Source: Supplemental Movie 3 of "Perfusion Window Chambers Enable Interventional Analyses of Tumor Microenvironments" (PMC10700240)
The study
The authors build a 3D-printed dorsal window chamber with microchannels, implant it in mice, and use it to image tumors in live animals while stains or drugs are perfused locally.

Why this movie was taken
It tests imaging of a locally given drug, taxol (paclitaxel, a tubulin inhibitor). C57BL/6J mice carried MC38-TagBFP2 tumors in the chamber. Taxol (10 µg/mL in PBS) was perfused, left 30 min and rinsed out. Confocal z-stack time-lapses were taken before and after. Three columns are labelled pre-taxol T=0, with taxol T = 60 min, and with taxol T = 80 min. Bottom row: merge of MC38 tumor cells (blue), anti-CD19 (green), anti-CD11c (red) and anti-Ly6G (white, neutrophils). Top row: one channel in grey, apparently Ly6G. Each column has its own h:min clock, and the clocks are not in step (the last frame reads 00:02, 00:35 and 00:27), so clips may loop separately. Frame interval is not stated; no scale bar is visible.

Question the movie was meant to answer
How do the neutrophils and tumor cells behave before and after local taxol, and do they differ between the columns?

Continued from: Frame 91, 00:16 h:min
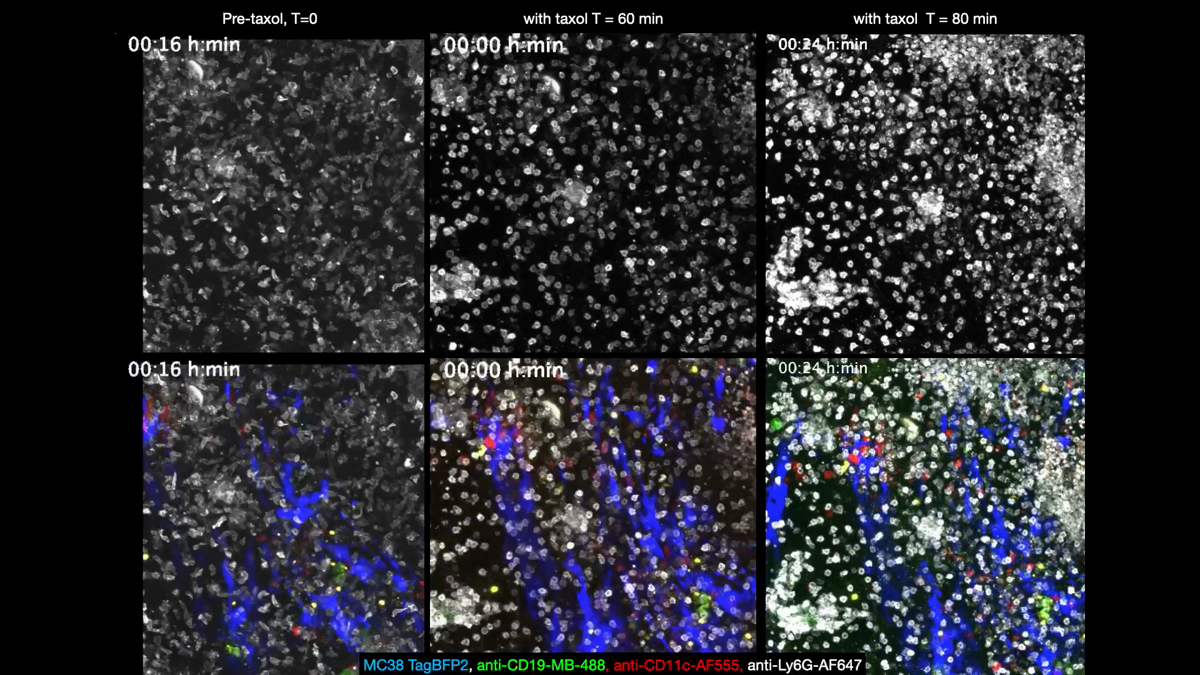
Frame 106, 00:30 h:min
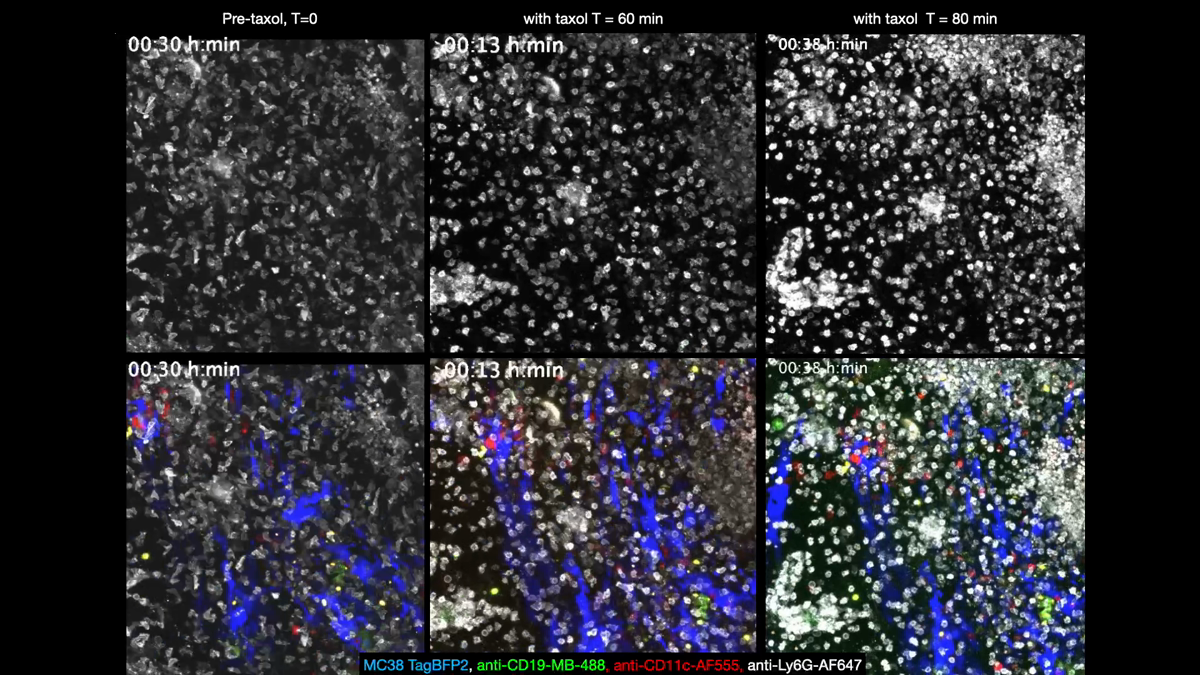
The neutrophils before taxol are still crawling: over 14 minutes their bent and stretched Ly6G outlines change shape and place, while the central cluster persists and the CD19+ structure stays put but fades. The returning upper-right group of small, compact Ly6G+ cells, evident from about 00:22, roughly matches the right-hand post-taxol sheet when placed against the CD11c+ cells and central cluster. The sheet's neutrophils were therefore probably present, at least in part, before the drug. The MC38 patch again loses its fork, so a depth change remains likely.

At 60 min, neutrophils become slightly less round within the first minutes and many shift place by 00:13, while the row beside the left cluster tightens without extending. At 80 min, isolated neutrophils stay round and over nine in ten hold their positions in each step. The left cluster keeps its hooked form, with only a few cells beside the tip of its arm moving. Its neutrophils are therefore at least as still as the isolated ones. The MC38 strands remain intact.

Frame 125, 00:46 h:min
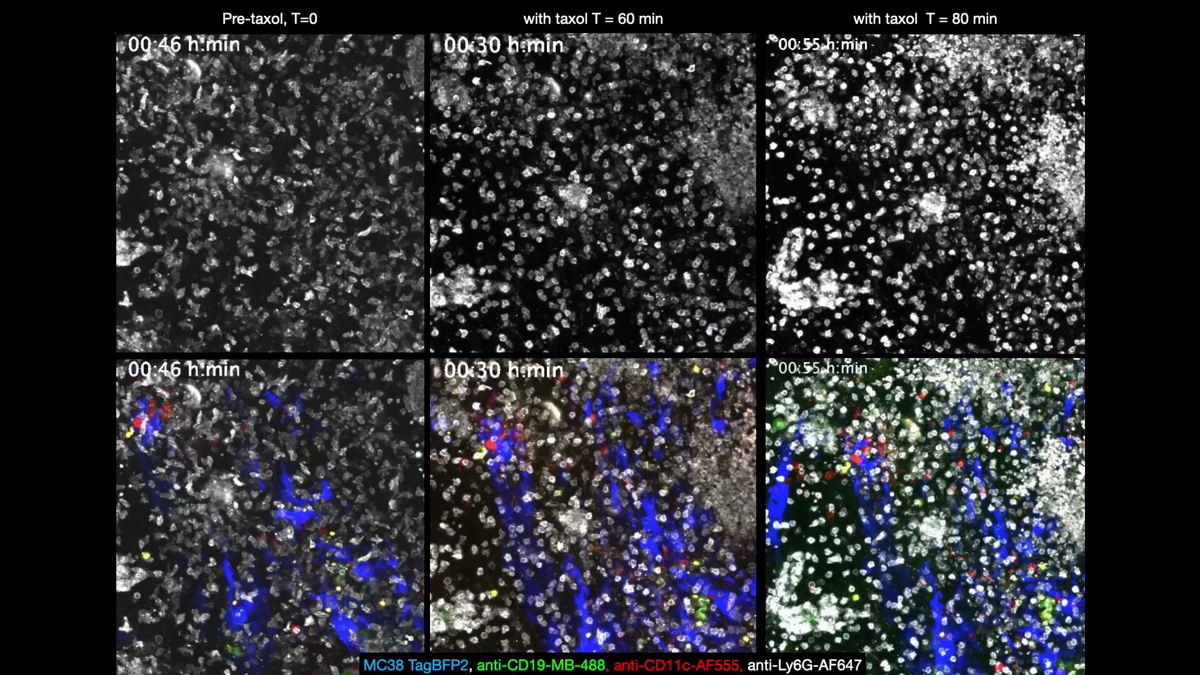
Before taxol, the neutrophils keep crawling for another 16 minutes. Bent and stretched Ly6G outlines change shape and place every few minutes, while the central cluster and CD11c+ cells persist. The left cluster re-enters as the field slides sideways. The right-hand group of small Ly6G+ bodies fades as the MC38 patch regains its fork, so depth also shifts, and neither change signals cell traffic.

At 60 min, the central cluster and MC38 strands hold in place, while compact neutrophils continue to shift and the left cluster's arm breaks up by 00:22. The right-hand sheet becomes more distinct without visible inflow. Its Ly6G+ bodies look smaller than the surrounding neutrophils, so they may be shrunken cells or fragments rather than newly arrived ones, though none is seen dying.

At 80 min, the neutrophils are at their stillest, with 98 to 100% holding position in each step. The left cluster itself does not rearrange. One or two neutrophils beside the tip of its arm, which had made it look curled, move aside by 00:55. A few cells therefore keep some motility, so the imaging is still live and the others have genuinely almost stopped.

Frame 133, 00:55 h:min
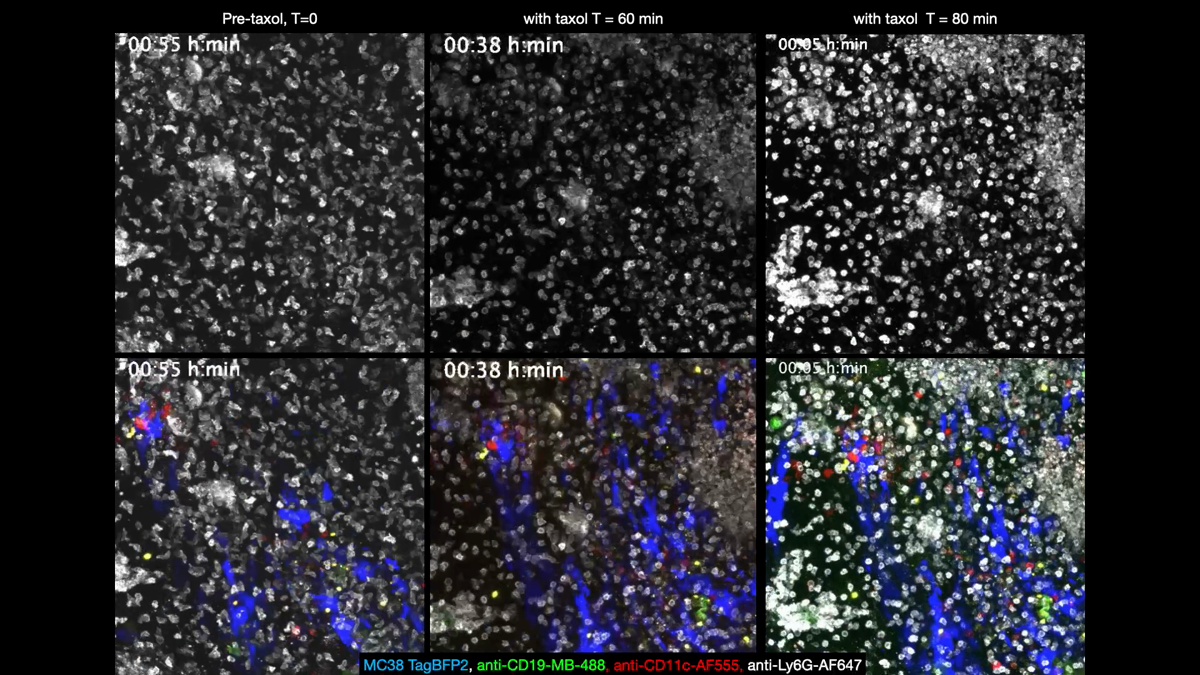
Before taxol, the neutrophils are crawling until about 00:52, then their outlines become on average somewhat more compact within one 3-minute step. The median length-to-width ratio slips from about 1.8 to near 1.65, still above the rounded post-taxol cells, and many elongated neutrophils remain, while the CD11c+ cells and central cluster persist. The MC38 patch loses its fork over the same minutes, so a depth change may exaggerate the shortening. This is a replay, not independent evidence.

At 60 min, the neutrophils stay compact, many with small indentations, and the clusters hold. Ly6G, CD11c and MC38 signals all fade by 00:38, which favours loss of focus or light over bleaching of one antibody, and hides fine shape.

The 80-min clip restarts, so its fainter sheet is not a biological reversal. Its neutrophils are round, and about 85% hold their place per step in these first 5 minutes, compared with nearly all of them at the clip's end. Neutrophil movement therefore declines further during the clip. Very bright Ly6G may mask some indentations, but not the change in position.

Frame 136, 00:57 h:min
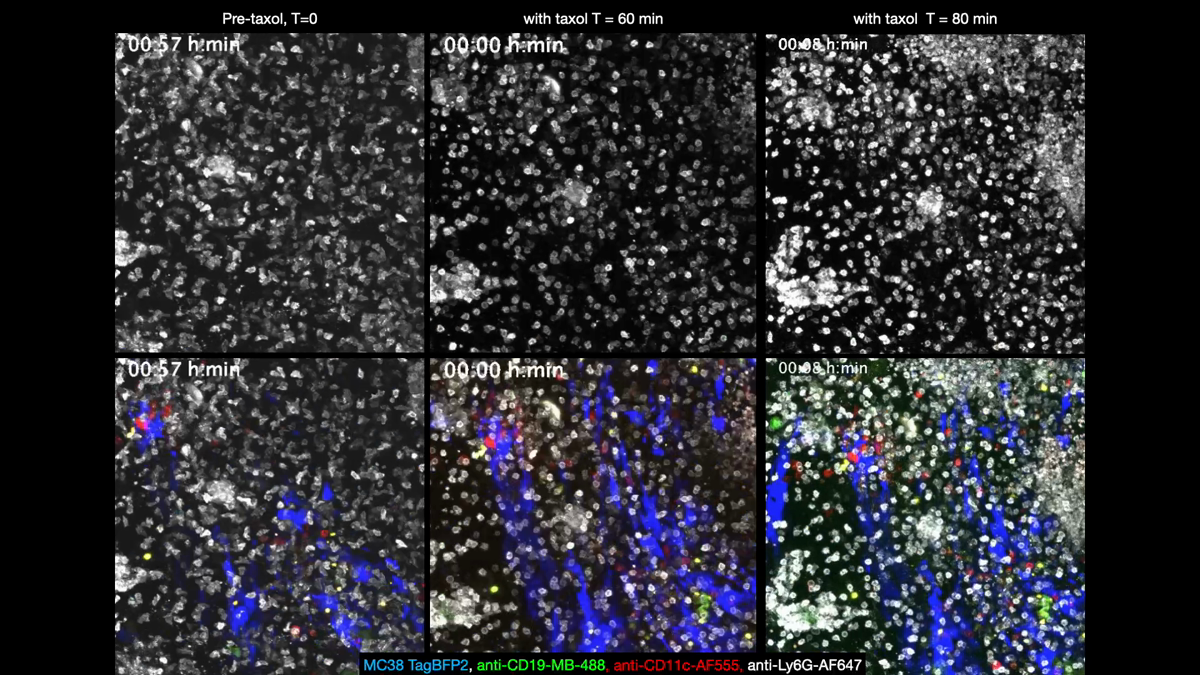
Before taxol, the neutrophils stay compact but still move: over 2 to 3 minutes their short, irregular Ly6G outlines change shape and place while the CD11c+ cells and MC38 patch barely shift. The loss of elongation near 00:52 was therefore not an arrest. Neutrophils can probably keep probing and crawling with shorter fronts, driven by actin.

The 60-min clip restarts, so its smooth, separate rings and faint right-hand sheet are its starting state, not a reversal. The end it replaces shows a long, bent Ly6G+ profile against the left MC38 strand, with no counterpart at the start. If it is one cell rather than two touching, at least one neutrophil had elongated again, supporting partial return of polarity. Other pairs in contact could mimic such recovery.

At 80 min, the round neutrophils and clusters show almost no displacement over 3 minutes, a clear contrast with the pre-taxol cells. The MC38 strands remain intact.

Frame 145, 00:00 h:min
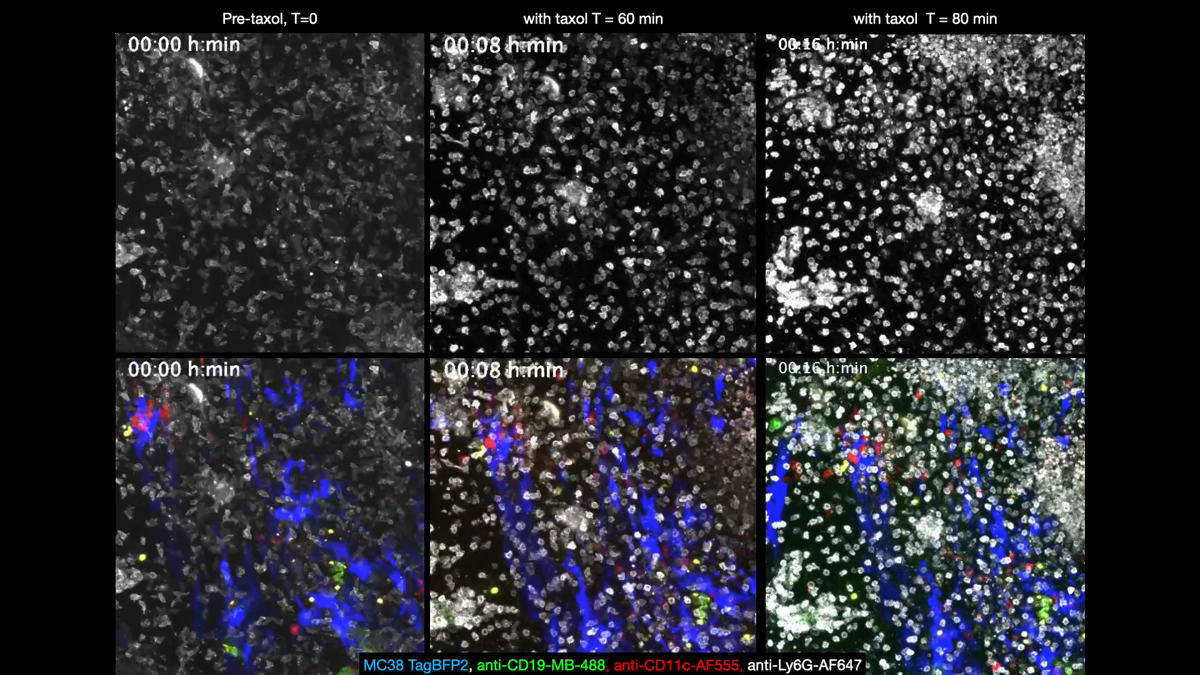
The neutrophils before taxol stay motile through 01:03: their Ly6G outlines keep changing place around the central cluster. On average they are a little more compact than at the restarted clip's opening, though stretched cells remain among them. MC38 strands reappear at 01:00, but the central patch is not fully forked, so the section may not have returned to its starting depth, and depth may explain part of this small difference. The CD19+ structure, distinct at the start, is faint. It had dimmed steadily from the opening while the MC38 patch came and went, which fits bleaching of the antibody label better than depth alone.

At 60 min, smooth rings become slightly more irregular by 00:05, and neutrophils keep shifting among their neighbours. A thin Ly6G+ streak also appears near the left edge between 00:05 and 00:08. It may be one neutrophil stretching or trailing a membrane process, as actomyosin could still allow with stabilized microtubules, but one time point cannot show crawling.

At 80 min, neutrophils remain round and nearly stationary for eight minutes. MC38 strands show no response in either post-taxol column.

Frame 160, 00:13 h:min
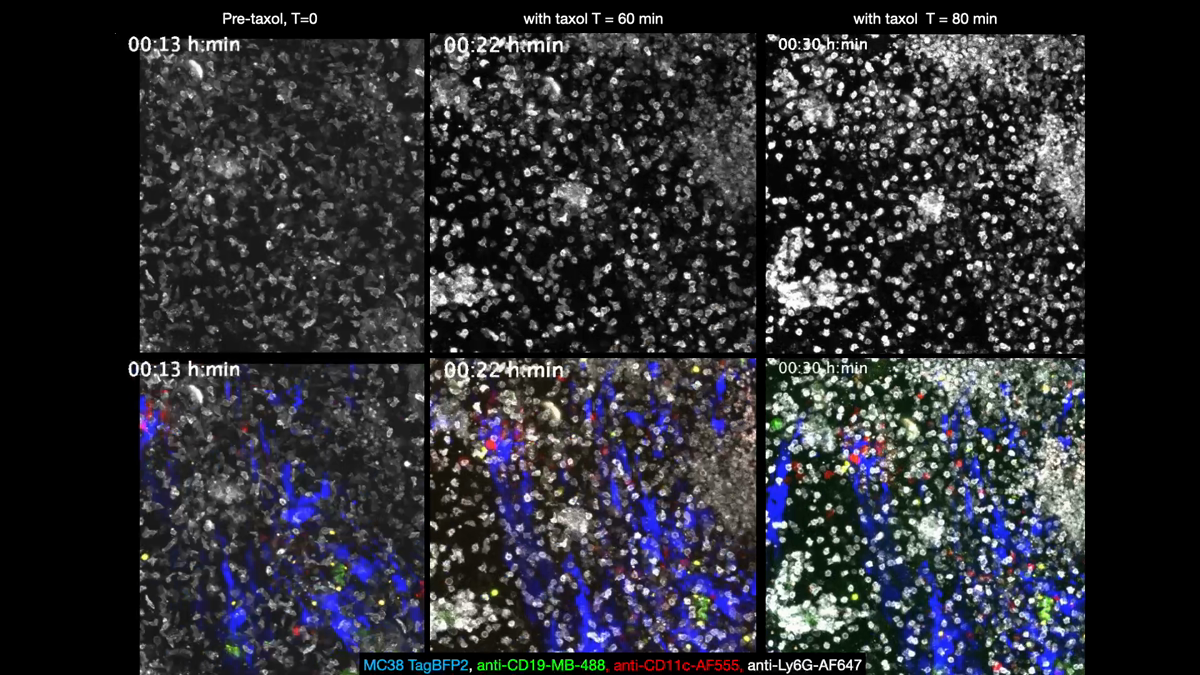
The neutrophils before taxol are crawling again in this replay: every 2 to 3 minutes their bent, stretched Ly6G outlines change shape and place, while the MC38 patch and CD19+ structure persist. The central neutrophil cluster looks broader and less compact by 00:13, so its edge cells may be exchanging with the surrounding crawlers, although depth drift could also blur it.

At 60 min, the left cluster's sideways arm is present through about 00:16, then shortens, leaving a more compact cluster by 00:22. Its neutrophils probably shift within minutes by actomyosin contraction and changing adhesion, despite their round shapes. The thin streak near the left edge is no longer evident, so it was probably a transient process or a cell that left the section, weak evidence for restored polarity.

At 80 min, isolated neutrophils stay round and nearly stationary for 14 minutes, with only a slight reshaping of the left cluster's curl. The MC38 strands show no response.

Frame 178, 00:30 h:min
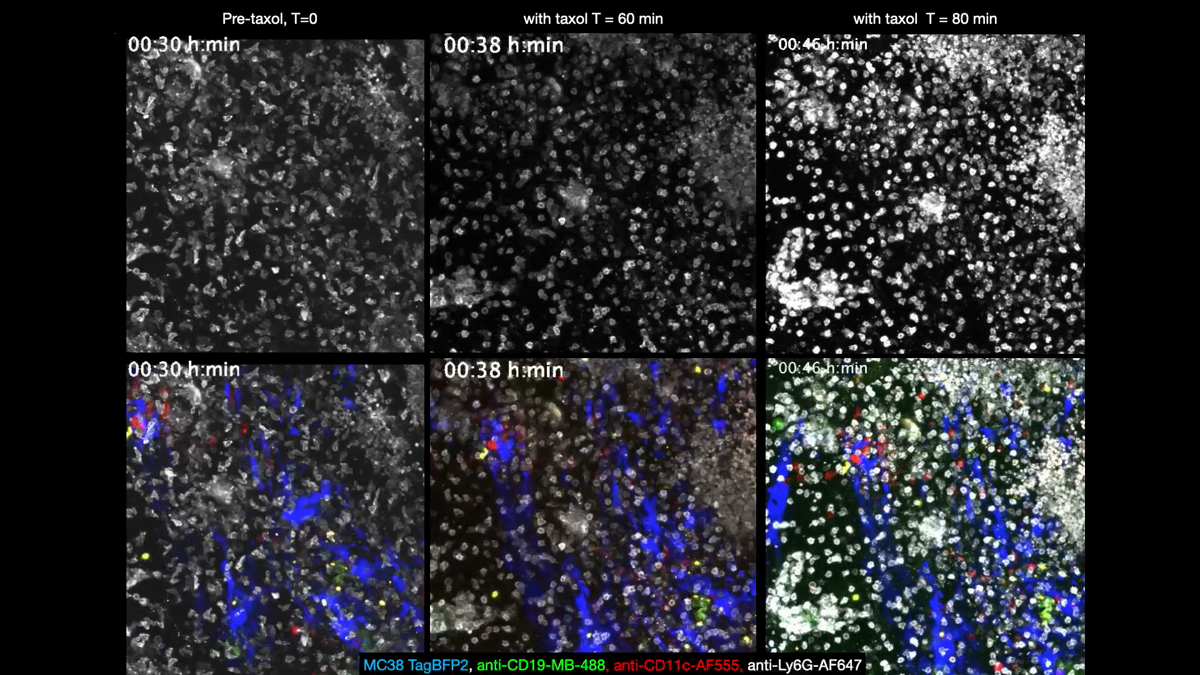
Before taxol, the neutrophils crawl throughout these 17 minutes: bent and stretched Ly6G outlines change shape and place every few minutes, while the central cluster persists and the CD19+ structure fades in place. An elongated neutrophil lies over MC38 cells beside the CD11c+ group at 00:27, and by 00:30 a longer, differently oriented outline lies there. It may be the same cell turning, or a second one arriving, and lasting contact is not shown. A hazy Ly6G+ group at the lower right fades as the upper-right group emerges and the MC38 patch loses its fork. Such opposite changes fit tissue shifting or tilting through the section better than neutrophil traffic.

At 60 min, compact neutrophils still move, with about half to six in ten holding place per step, but the field-wide dimming by 00:38 again limits shape reading. At 80 min, isolated neutrophils remain round and nearly all hold their positions for 16 minutes, and the left cluster keeps its hook, so migration there has almost stopped. The MC38 strands show no response.

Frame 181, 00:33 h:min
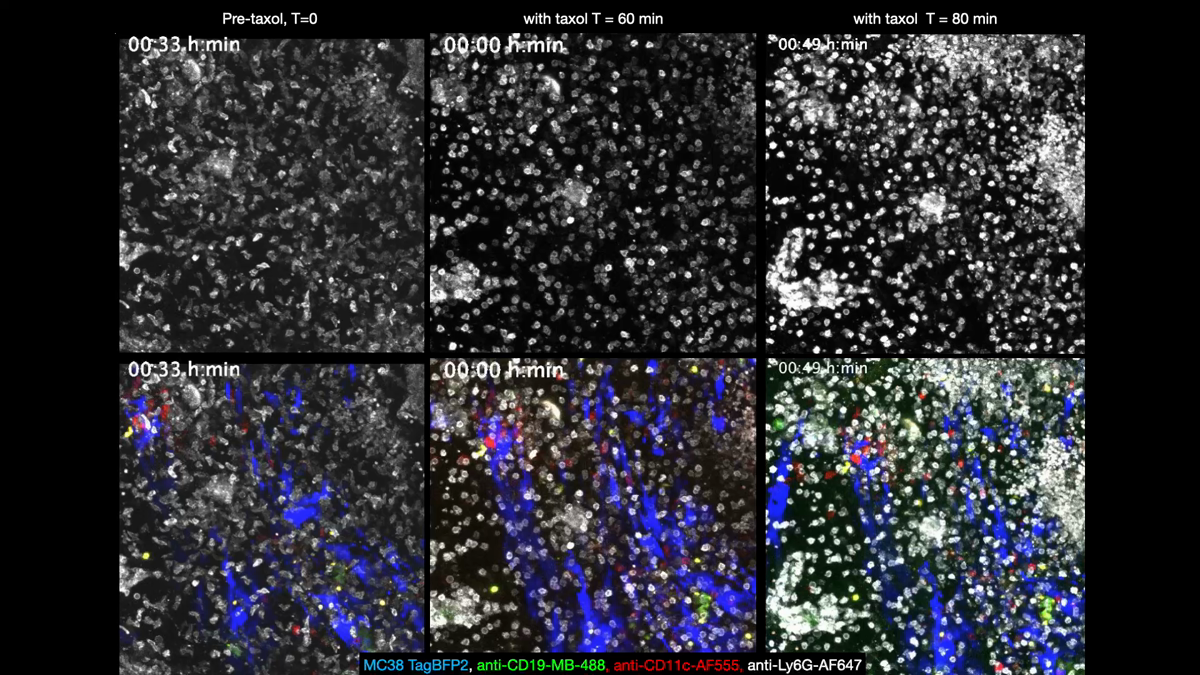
The neutrophils before taxol keep reshaping within one 3-minute step. Several of the longest Ly6G outlines give way to shorter, irregular ones, and few cells can be matched, while the MC38 patch and CD11c+ group stay recognisable. This fits fast cycles of front extension and rear contraction, though a sideways field shift and softer Ly6G contrast could hide thin fronts. The bent neutrophil beside the CD11c+ group probably remains there but looks shorter and more curved, so it may be pausing or turning; two time points cannot establish contact with the tumor cells.

At 60 min, the clip restarts, so the smooth, separate rings, brighter MC38 strands and faint right-hand sheet show its starting state, not recovery.

At 80 min, practically every neutrophil keeps its place and outline from 00:46 to 00:49. Around this time rare cells still creep, so the tissue is still being imaged live and this is near-complete arrest of neutrophil migration. No tumor-cell response is evident.

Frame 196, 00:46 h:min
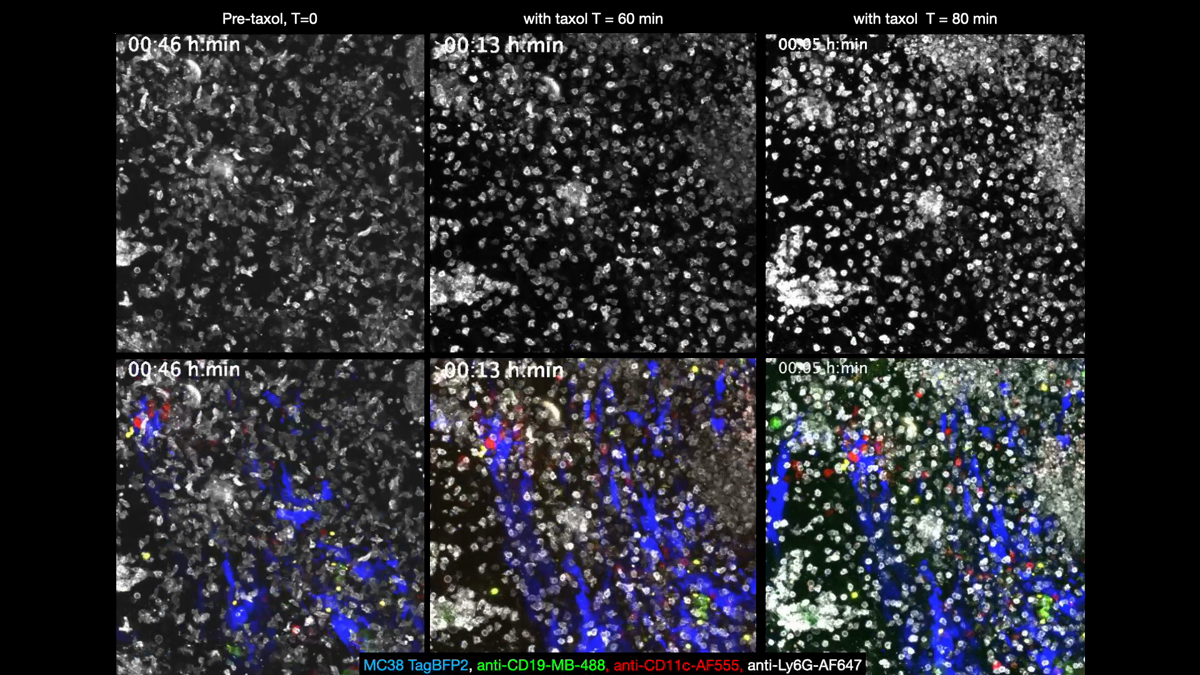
Before taxol, the neutrophils keep crawling: every 2 to 3 minutes bent and stretched Ly6G outlines change shape and place, while the central cluster and CD11c+ group persist. The bent neutrophil beside the CD11c+ group is gone by 00:36, and another elongated outline lies there at 00:46. Contacts with these MC38 and CD11c+ cells are therefore probably brief and repeated by different neutrophils, unless one cell left the section and returned. The MC38 patch regains its fork as the upper-right Ly6G+ group fades, again fitting a depth shift. A bright crescent near the CD11c+ cells holds its place in all three columns and also appears in other channels. It is therefore probably autofluorescent or nonspecifically stained tissue, and a fixed landmark against which neutrophil turnover stands out.

At 60 min, round neutrophils again become slightly irregular, many shift place by 00:13, and the row beside the left cluster tightens, while MC38 strands hold.

At 80 min, nearly all neutrophils stay in place up to 00:55. The dimmer sheet then reflects the restart, after which round neutrophils barely move for 5 minutes.

